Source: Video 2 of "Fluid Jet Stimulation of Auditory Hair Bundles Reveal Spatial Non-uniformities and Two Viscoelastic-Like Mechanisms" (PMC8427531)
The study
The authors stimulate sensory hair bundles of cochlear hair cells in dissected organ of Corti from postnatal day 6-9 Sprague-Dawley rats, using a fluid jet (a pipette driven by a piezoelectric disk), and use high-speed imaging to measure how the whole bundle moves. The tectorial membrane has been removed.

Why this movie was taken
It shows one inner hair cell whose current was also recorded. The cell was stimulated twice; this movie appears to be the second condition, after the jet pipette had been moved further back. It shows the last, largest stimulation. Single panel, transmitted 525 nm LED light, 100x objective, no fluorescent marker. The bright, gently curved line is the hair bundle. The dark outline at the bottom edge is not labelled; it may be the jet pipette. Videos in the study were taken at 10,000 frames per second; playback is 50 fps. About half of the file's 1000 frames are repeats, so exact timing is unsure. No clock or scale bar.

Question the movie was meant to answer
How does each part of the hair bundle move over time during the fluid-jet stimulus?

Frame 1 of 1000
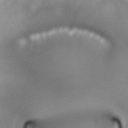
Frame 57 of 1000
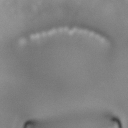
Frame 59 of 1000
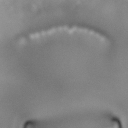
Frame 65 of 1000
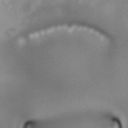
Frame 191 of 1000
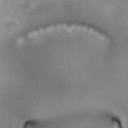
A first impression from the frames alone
Under one jet step, one half of the bundle overshoots and falls back while the other half only creeps up. Seen: all regions start at frame 57. The far half then runs past its settled deflection by about a quarter to a third (peak near frames 85-95) and falls back by 191. The end near the spot shows no overshoot and keeps gaining forward deflection. Opposite onset shapes within one inner hair cell mean that a single displacement trace, or the average over the bundle, cannot represent the stimulus to every transduction channel. Known: channel opening follows local tip-link tension. Inference: the spread could broaden current onset or create false fast adaptation, because the far half physically moves back while the jet is on. The cause is open: jet redistribution, uneven stiffness, or local channel reclosure pulling back.

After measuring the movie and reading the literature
One side of the hair bundle recoils
In the single cell filmed, a steady fluid jet makes the right half of the hair bundle overshoot and fall back while the left half only creeps forward, which the authors already report and plot as a stimulus artefact.

The tests that would settle the cause cannot be run here: no channel block, sideways pipette shift or flow measurement was filmed for this cell. What follows is one cell, one movie, one step.

The observation is real. Of 14 tracked positions along the bundle, the six on the right overshoot by more than 10% of their trough level and fall back. Seven on the left and centre-left do not, and one near the centre is marginal. The patches overlap, so these are not independent counts. The right side peaks at frames 89-91; the left has then reached only 70-80% of its final position. Two other trackers agree except at the central kink. The change is graded, and the right side also creeps forward after its recoil. Fitted contrast falls on the right at peak, so exact sizes are uncertain.

When the jet stops there is no mirrored undershoot. A linear response predicts -0.67 pixel at the strongest position; +0.58 was measured. This argues against linear passive mechanics, but equally against a purely linear redistribution of the jet.

In the one other movie, an outer hair cell, 15 of 15 positions creep without overshoot. The better control is printed: Figure 8A shows this same cell with the pipette closer, both sides creeping.

The source paper already reports the finding. Figure 8B plots the creeping left, the recoiling right and the current. The Methods attribute it to cellular debris on one side after the pipette was moved back, and say it made a false fast current decline. The first reader's main inference is therefore the authors' published conclusion.

I favour an external, one-sided stimulus artefact. The debris itself is the authors' statement; I could not see it. The one mobile particle lies at the left end, and nothing visible touches the right half. Three things weaken the account. Pipette position is confounded with time and push size. The printed current seems to peak before the filmed recoil, though the figure resolves only about 1 ms. And Figure 8A shows some current decline without recoil. Active pull-back by channels is less likely but untested.

The nearest other paper I opened, PMC8357788, shows uneven stereocilia motion in inner hair cells in situ, without a jet step. What I add is the gradient and the failed mirror test. The value is low.

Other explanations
1) Local channel reclosure or active recoil. For: occurs with current decline; nonlinear, as the off-step is. Against: absent in Fig. 8A; one-sided; but pipette position, push size and time are confounded and no block was done. About 0.12.
2) Passive bundle mechanics (uneven stiffness). Against: linear prediction wrong in sign at 6 of 14 patches; absent in Fig. 8A; normal outer hair cell bundles in Fig. 6A creep without overshoot. About 0.08.
3) Tracking or defocus. For: gain and residual change on the right. Against: three trackers and difference images agree. Below 0.03.
4) Pipette movement. Brief 0.1 px shift; the rims shimmer slightly more during the step, the mouth does not. Fig. 6 notes pipette vibration at large stimuli. Below 0.03.

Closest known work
PMC8427531 (source; relevant passages and figures opened): same cell, movie, left/right contrast and false-adaptation inference. Left as new: only the 14-position gradient and the failed off-step mirror test.
PMC8357788 (opened in passages): individual inner hair cell stereocilia differ in magnitude and phase in situ under stapes stimulation, and it states that inner hair cell bundles lack cohesiveness under probes or jets, with consequences for ensemble current. Same general point; differs in adult mouse, tectorial membrane intact, no jet step; the passages I read show no one-sided recoil.
Nam et al. 2015 is cited in the source for uneven stimulation by stiff probes; not opened.

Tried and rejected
Debris crossing the right half: none seen, while the same views do show the left particle. Material at the pipette mouth: none; both rims slightly more active during the step. Timing of current against recoil: printed figure too coarse. Bundle-average displacement falls about 8% (3.01 to 2.77 px), close to the current drop at the largest step read by eye in Fig. 8B, but near-saturated current makes this a weak match. Fig. 8A also shows a smaller current decline at a low step without recoil, so not all decline in this cell needs recoil.

